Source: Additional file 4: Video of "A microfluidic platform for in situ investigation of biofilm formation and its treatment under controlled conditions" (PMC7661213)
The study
The authors build a flow chamber (180 µm high, 3 mm wide) in which three inlet streams run side by side under laminar flow. They use it to film Escherichia coli DH5α on the glass floor and test how the growth medium affects adhesion and later surface colonization.

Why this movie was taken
It is the view from the area fed with tryptic soy broth (TSB), a nutrient-rich medium; companion movies show the area fed with modified M9 minimal medium and the interface of the two. Bacteria suspended in PBS were injected through the central inlet for 1 h, then stopped; sterile medium was then perfused from the outer inlets (200 µl/min each) at about 25 °C. Single panel, label-free transmitted light (bright-field), no fluorescent marker; grey levels are not a reporter. Images were acquired every 10 min; the printed clock runs from 00 to 44 hours, and the file contains repeated frames. Scale bar 100 µm. Black side bands are padding.

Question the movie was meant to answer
What do bacteria attached to the glass do over time under TSB flow, and how, if at all, does their coverage of the surface change?

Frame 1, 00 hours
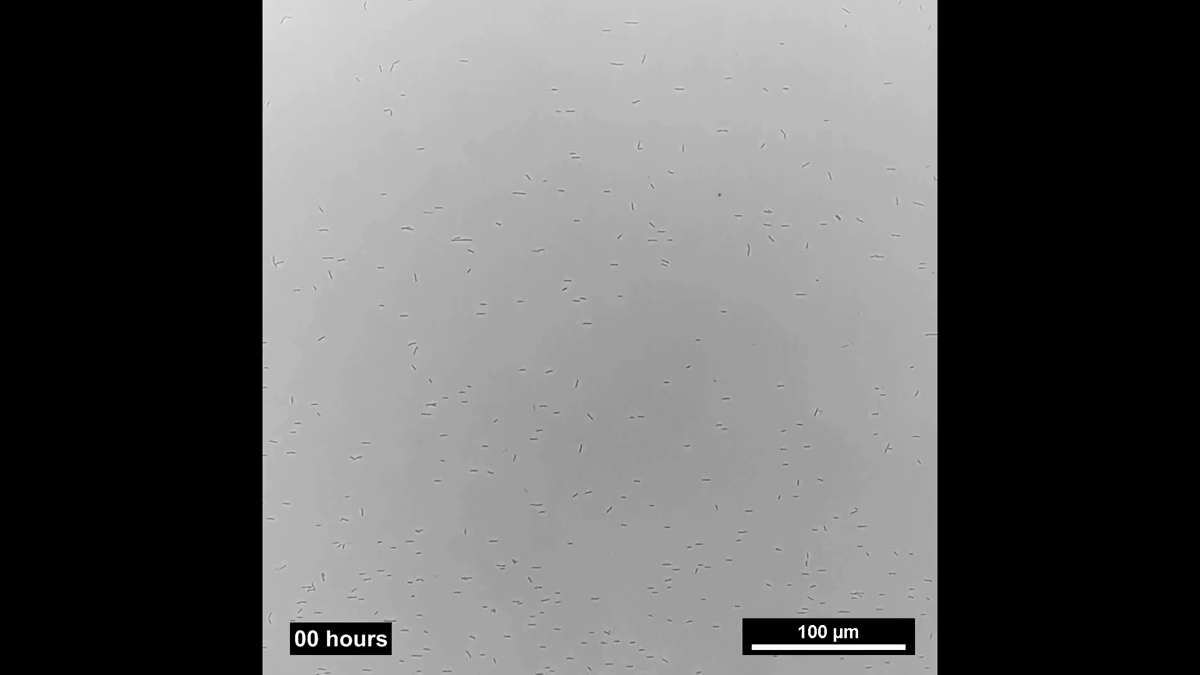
The system is a population of E. coli DH5α, a laboratory K-12 strain, held on glass under flowing rich medium. In E. coli generally, cells first stick by weak physicochemical forces, then hold more firmly with surface structures such as type 1 fimbriae and curli; biofilm forms if daughters stay and secrete matrix. Because the medium is now sterile, coverage can rise only through division of attached cells or resettling of cells shed upstream, and it falls when shear lifts cells off. TSB supplies amino acids and sugar for fast growth, so the experiment asks whether growth outpaces loss, or whether well-fed cells let go.

At 00 hours the population is at the initial adhesion stage: a few hundred rods lie singly or in pairs, with wide bare glass between them and no microcolonies or visible matrix. Attachment is denser toward the bottom of the field, probably the side nearer the central stream that delivered the bacteria. Most rods share one axis, probably the flow direction, suggesting that drag aligned them as they settled. Several are long, kinked or joined end to end, consistent with cells near division, though chance neighbours could look similar. A single frame cannot show whether they are growing or how firmly they hold.

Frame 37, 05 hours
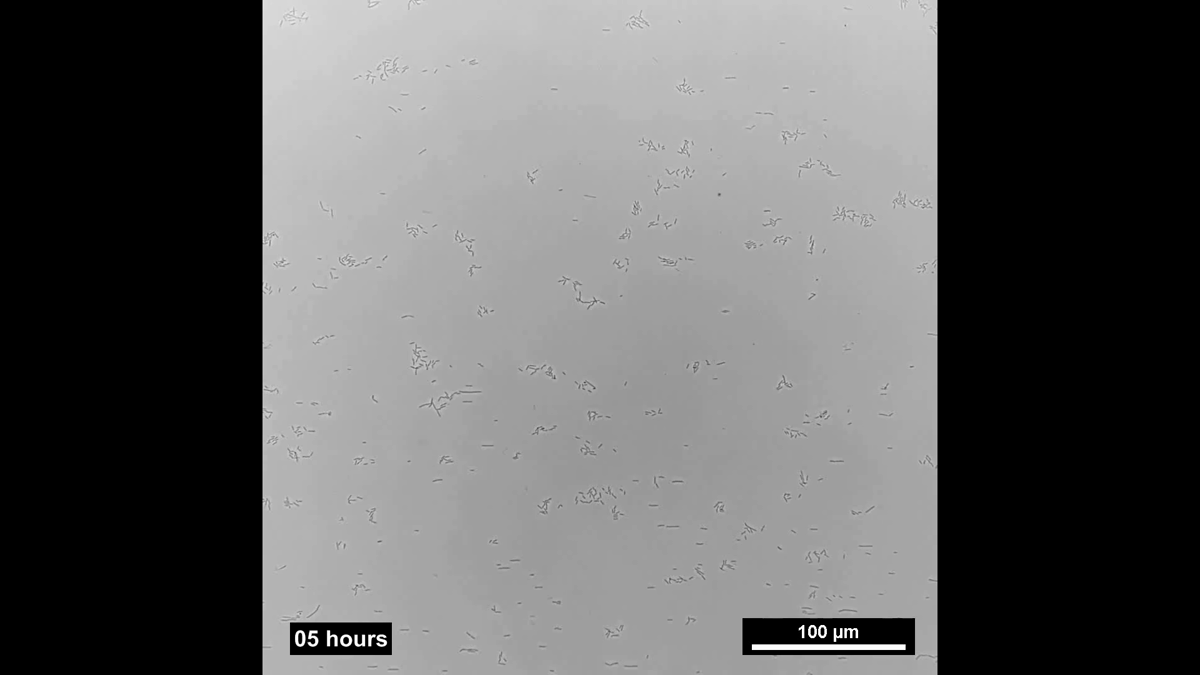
The attached cells have come out of the lag after PBS and are multiplying in place, while weakly held cells are being lost. In the first hour many rods lengthened before dividing. Since then, some have founded microcolonies. One lone rod near the left side was two cells soon after the first hour and has become roughly 18, about three doublings and so a generation time of around 1.5 h, reasonable at 25 °C. Most colonies gain cell area more slowly, doubling in roughly 2.5-4 h, partly because daughters overlap or leave. Because these groups expand around their founders' positions, division rather than resettling best explains them.

Growth is patchy: about two-fifths of the original attachment sites are now empty, in similar proportion over most of the field. The early density gradient has faded mainly because cell area roughly doubled through the rest of the field but gained almost nothing along the initially crowded lower side, where few founders made colonies. Remaining singles mostly lie along the presumed flow axis, whereas microcolony members point in many directions. Perhaps the aligned cells are pole-tethered and shed daughters, while founders adhere along their length. The microcolonies remain loose and flat, with glass visible between cells; bright-field cannot show whether matrix has formed.

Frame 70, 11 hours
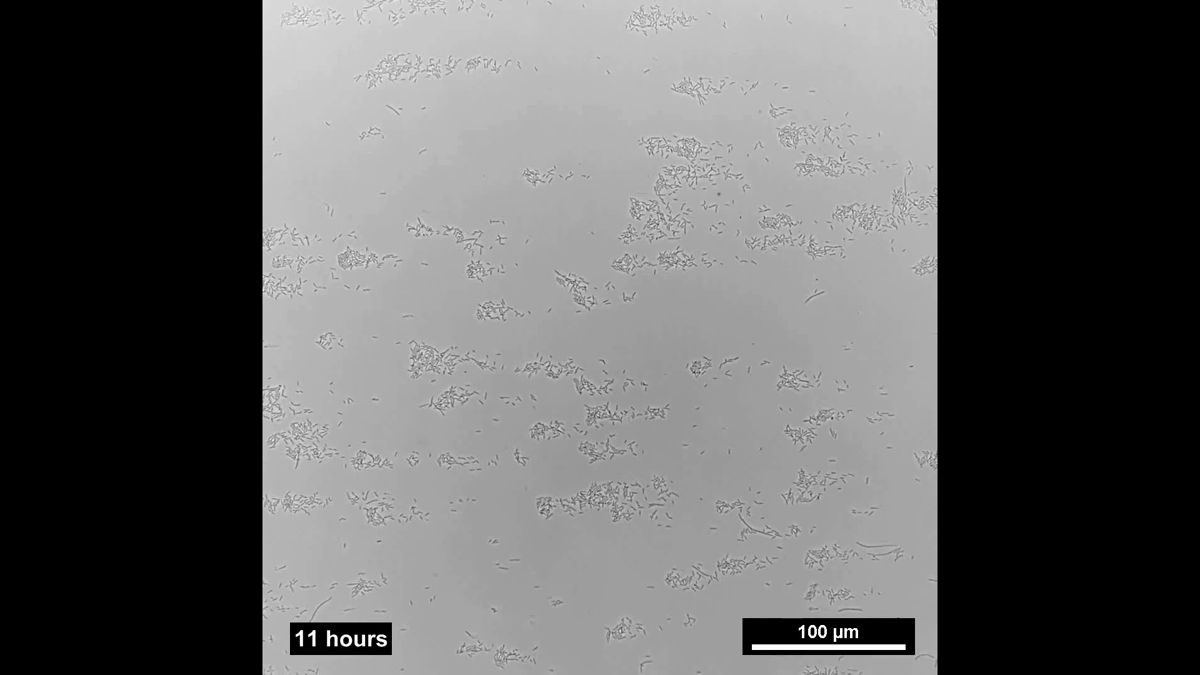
The surviving founders' descendants now drive colonization: division is outpacing loss, and total cell area has risen steadily, about threefold since 05 hours. Most microcolonies hold several times more cells, and neighbours are merging into crowded patches, still largely one cell thick. A large group below the centre rose from about 30 to well over 100 cells. That falls short of the roughly 13-fold expected over the 5.5 h between these frames at the fastest generation time seen earlier, 1.5 h, so many daughters probably leave, though slower growth would look similar.

Growth is strikingly one-sided. The colonies' left edges stay nearly fixed while tails of scattered singles extend rightward, suggesting rightward flow that carries daughters a short way before they reattach. Resettling therefore now adds to the division emphasized earlier.

From about 7-8 hours a few cells have grown into curved filaments many cell lengths long, elongating with division apparently blocked or delayed, perhaps by stress. The isolated one right of centre grows from about 10 to 15 µm between 08 and 11 hours. Some isolated rods have barely changed and may be dormant or dead.

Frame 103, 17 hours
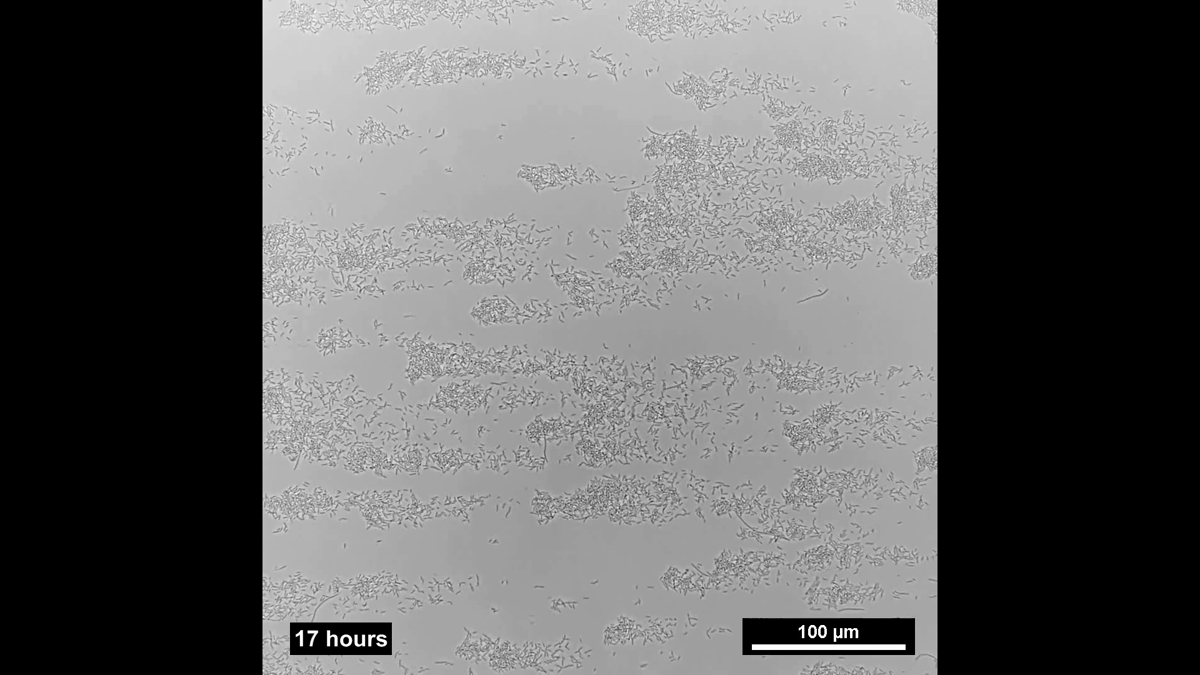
The attached population is still growing faster than it is lost, and separate microcolonies are fusing into bands along the flow. Coverage has risen steadily, roughly doubling or tripling since 11 hours. That is far below unrestrained growth at the 1.5 h generation time, so many daughters probably still leave, or growth has slowed.

Upstream edges remain almost fixed while colony cores pack tightly and their downstream tails fill in. Near the upper left edge, dozens of scattered cells now occupy glass that held only a few, with no dense core among them. They probably resettled from colonies upstream, outside the view. Bare lanes persist between bands, as expected if laminar flow carries shed cells straight downstream with little sideways swimming.

The cores look crowded, but stacking or matrix cannot be confirmed in bright-field. The isolated filament right of centre has lengthened about 1.5-fold without separating, so it is alive, and new filaments have appeared at colony edges. A few lone rods remain unchanged.

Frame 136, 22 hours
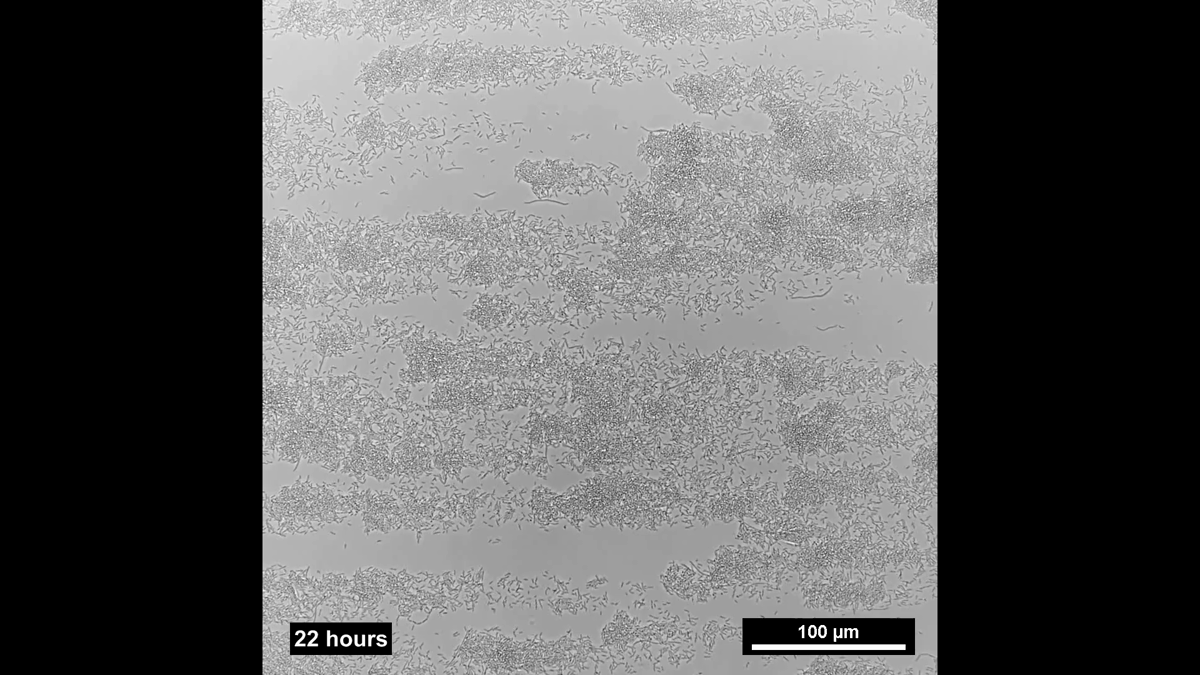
The attached population is closing its gaps and probably starting to grow upward. Coverage has risen steadily from roughly a third of the glass to well over half, as daughters and resettled cells fill the spaces between colonies and fuse neighbouring bands. Upstream edges still barely move, and a few lanes along the flow stay nearly bare, so attachment remains concentrated on and downstream of existing colonies.

From about 19–20 hours, the colony cores change texture: distinct flat rods give way to dense, dark grains. Cells there are probably overlapping or tilting off the glass. In other bacterial colonies, growth pressure in a crowded, anchored layer forces cells upward; here bright-field cannot confirm height or matrix. If they are stacking, coverage now underestimates growth.

Filaments appear abruptly on bare glass, including one beside the small colony left of centre at about 18 hours, which supports arrival from elsewhere rather than growth in place. The older isolated filament keeps lengthening slowly without visibly separating.

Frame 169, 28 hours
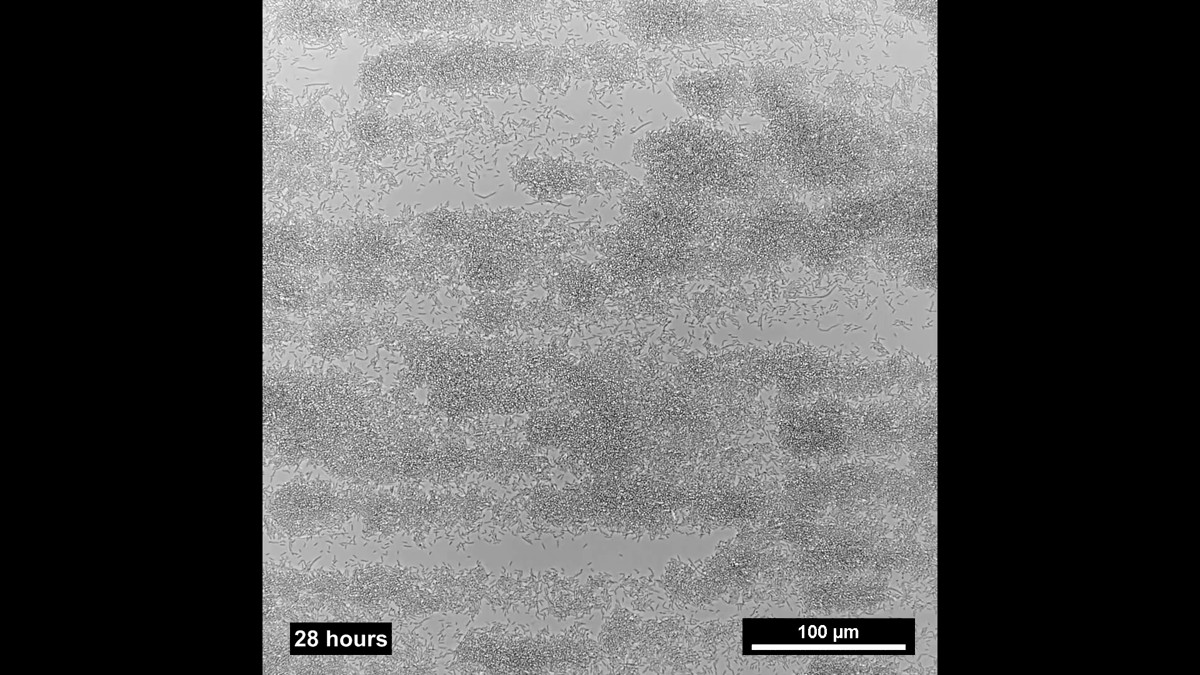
The population is now thickening as well as spreading, and the shed cells have begun to colonize the lanes they had spared. Coverage climbs steadily from well over half to roughly four-fifths of the glass, with no patch visibly tearing away. Colony cores enlarge and darken into continuous grainy mats, most clearly at upper right, where several cores fuse. This strengthens the case for overlapping cells, though bright-field still cannot measure height or show matrix.

The lane right of centre and those at upper left gain dozens of scattered singles, mostly without a local cluster to produce them, so resettling best explains the early filling. A larger population probably sheds more cells, and rolling, tumbling or weak swimming may carry some sideways. The lower-left lane stays largely open, so seeding remains uneven.

Upstream edges advance only a few micrometres. The long filament right of centre persists without obvious division, now among newcomers.

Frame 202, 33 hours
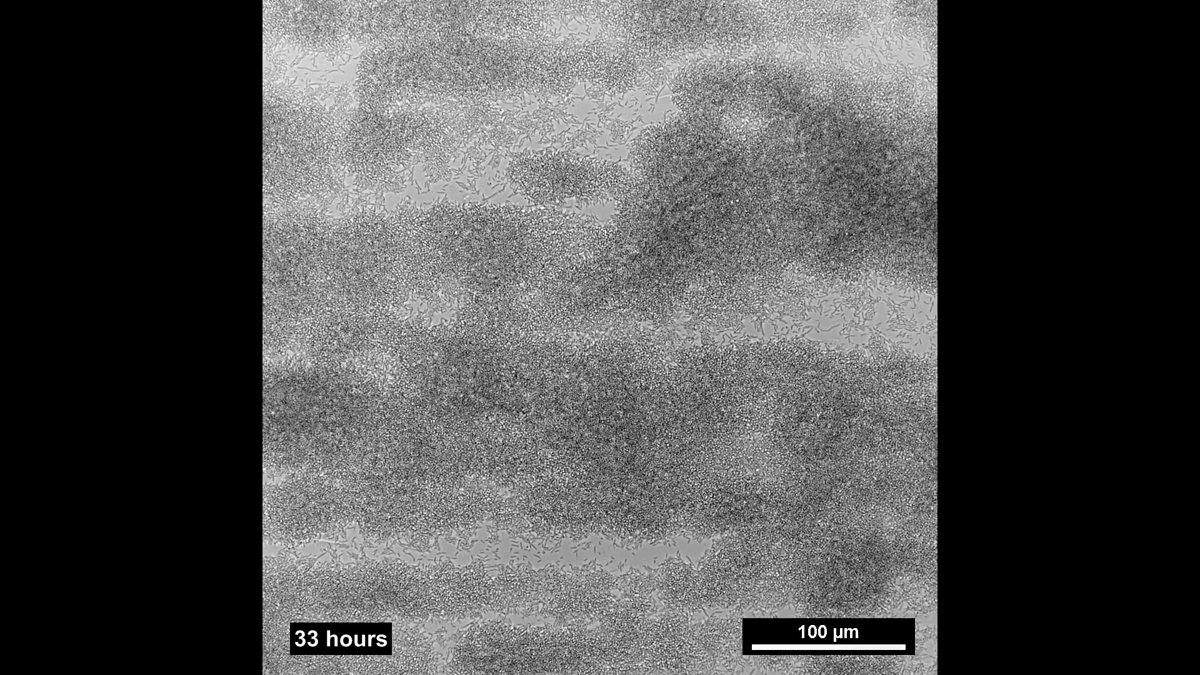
The population is shifting from covering glass to building biomass above it: bands have joined into a nearly continuous mat over roughly nine-tenths of the surface, and the colonies keep darkening where little bare glass remains. At upper right, separate cores and the gaps between them merge into one broad dark patch, most strongly after about 30–31 hours. Single rods there can no longer be resolved, as expected if stacked cells scatter more light and lie at different heights. Daughters retained in this crowd are probably pushed upward; matrix may help hold them, but bright-field cannot show it, and I see no patch tearing off.

The last lanes fill unevenly. The lower-left lane, nearly empty at 28 hours, now holds many singles, and mats encroach on lane margins. Yet the open part of the lane right of centre gains cells only modestly, well below unrestrained growth, so many newcomers probably detach again or shed daughters. The small colony left of centre darkens but hardly advances upstream.

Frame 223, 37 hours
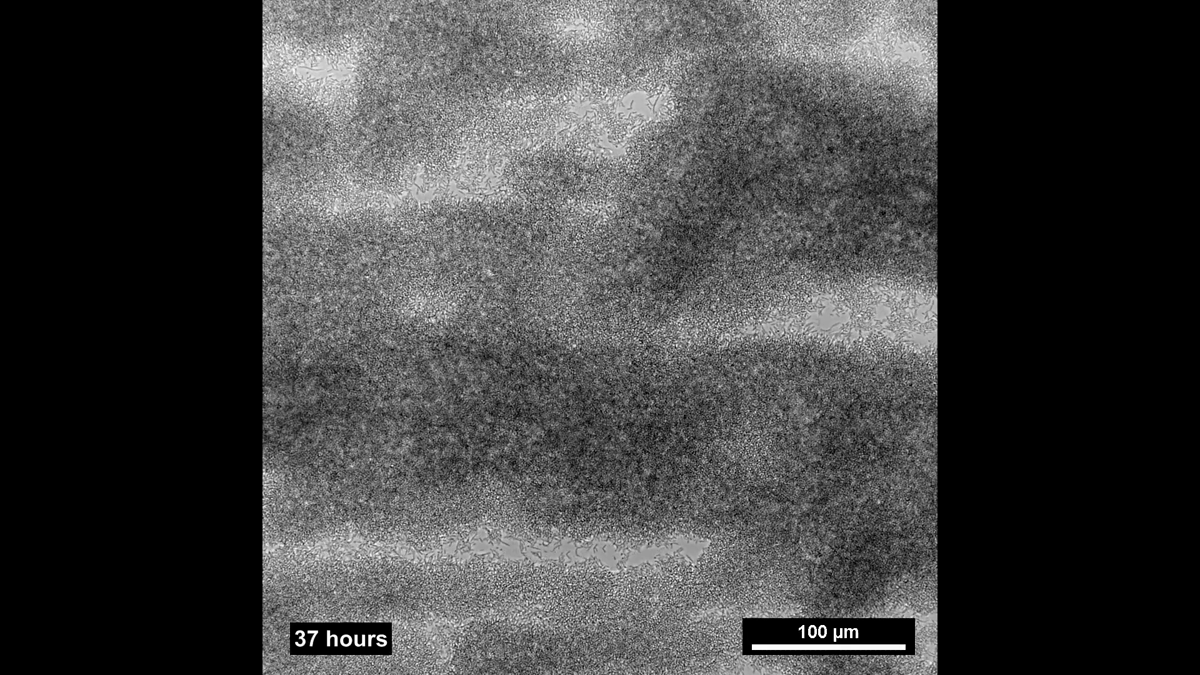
The population is now putting most of its growth into depth: coverage rises only from about nine-tenths to roughly 95%, while nearly the whole mat darkens progressively. The remaining bare glass stays as bright as before, so the darkening reflects more biomass in the light path. Below the centre, separate cores fuse into one broad dark band, and the pale gap within the upper-right mat closes by about 35–36 hours. Cloudy mottling several cells wide probably marks uneven piles above the glass, though height and matrix remain unmeasured. Thickening shows no obvious slowdown, so nutrients probably still reach many dividing cells; no patch visibly tears off.

The lanes close from their margins and from their left ends, as division packs the singles into continuous cover. The last openings in the upper-left and lower-left lanes lie just left of old colony fronts, which still barely advance. This fits rightward flow carrying daughters away from those fronts, leaving resettled cells and lateral growth to fill the glass.

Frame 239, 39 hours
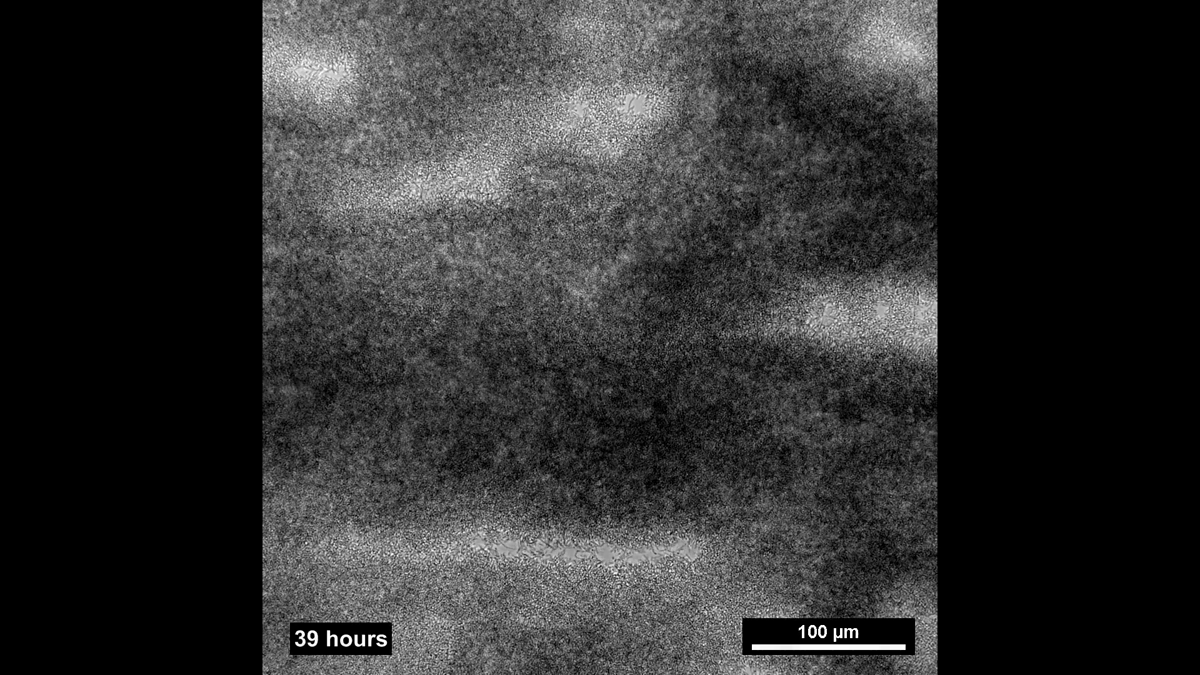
The population has nearly finished covering the glass and is still piling biomass on top. Coverage rises only from about 95% to roughly 98–99%, yet the mat darkens steadily, most strongly in the band below the centre and at upper right, so continued division, with most daughters retained, best explains the gain. The strip below the lower-left lane darkens much less; thickening still seems strongest around the older, denser cores.

The last lanes close by infilling. Right of centre, the thick mat advances along the lane from its left end, while cells in the lane pack into a dense layer and the largest bare patch shrinks from roughly 25 to 15 µm. The lower-left lane likewise fills from the left, leaving a narrow strip beside the old colony front.

The cloudy mottling rearranges while the lanes stay in place. Perhaps upper cells are loosely held and shift with flow or growth over an anchored base, though changing light scatter could look similar. No patch tears down to glass; loss of single cells cannot be judged.

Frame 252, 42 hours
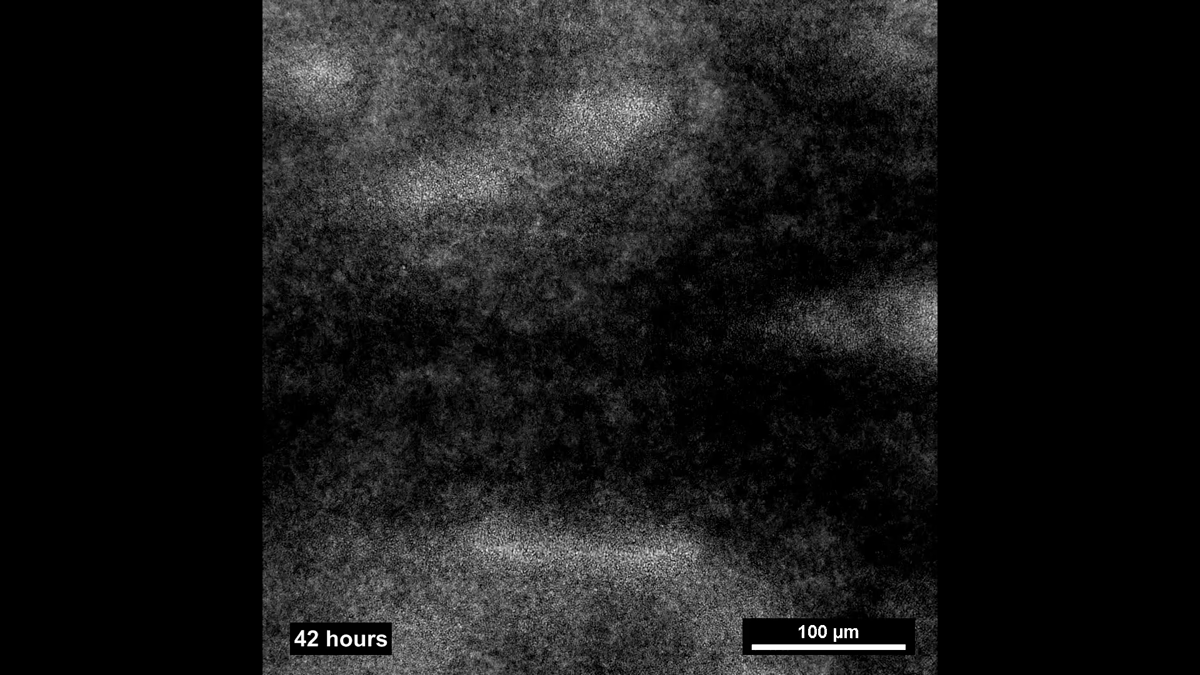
The population has completed its cover of the glass, so nearly all visible growth now goes into depth. The last bare patches in the lane right of centre and at upper left close by about 40-41 hours, and the strip beside the old lower-left colony front fills soon after. The former lanes remain the thinnest cover, so the mat still carries the pattern of where its founders first held on.

Biomass keeps rising in the field as a whole without an obvious pause, as the lanes dim and shrink from their left ends and the upper-right mat darkens. Continued division with daughters retained explains this best. Nutrients probably still reach many cells, though deeper ones may be starved or short of oxygen. The darkest areas already reach the black end of the image, so further thickening there would be hard to see.

Every part of the band below the centre is darker at 42 hours than at 39, but not steadily: around 41-42 hours patches a few tens of micrometres wide stall or clear slightly for up to about an hour while their surroundings keep darkening. Loosely held upper cells may be moving or leaving there, but no patch opens to glass.

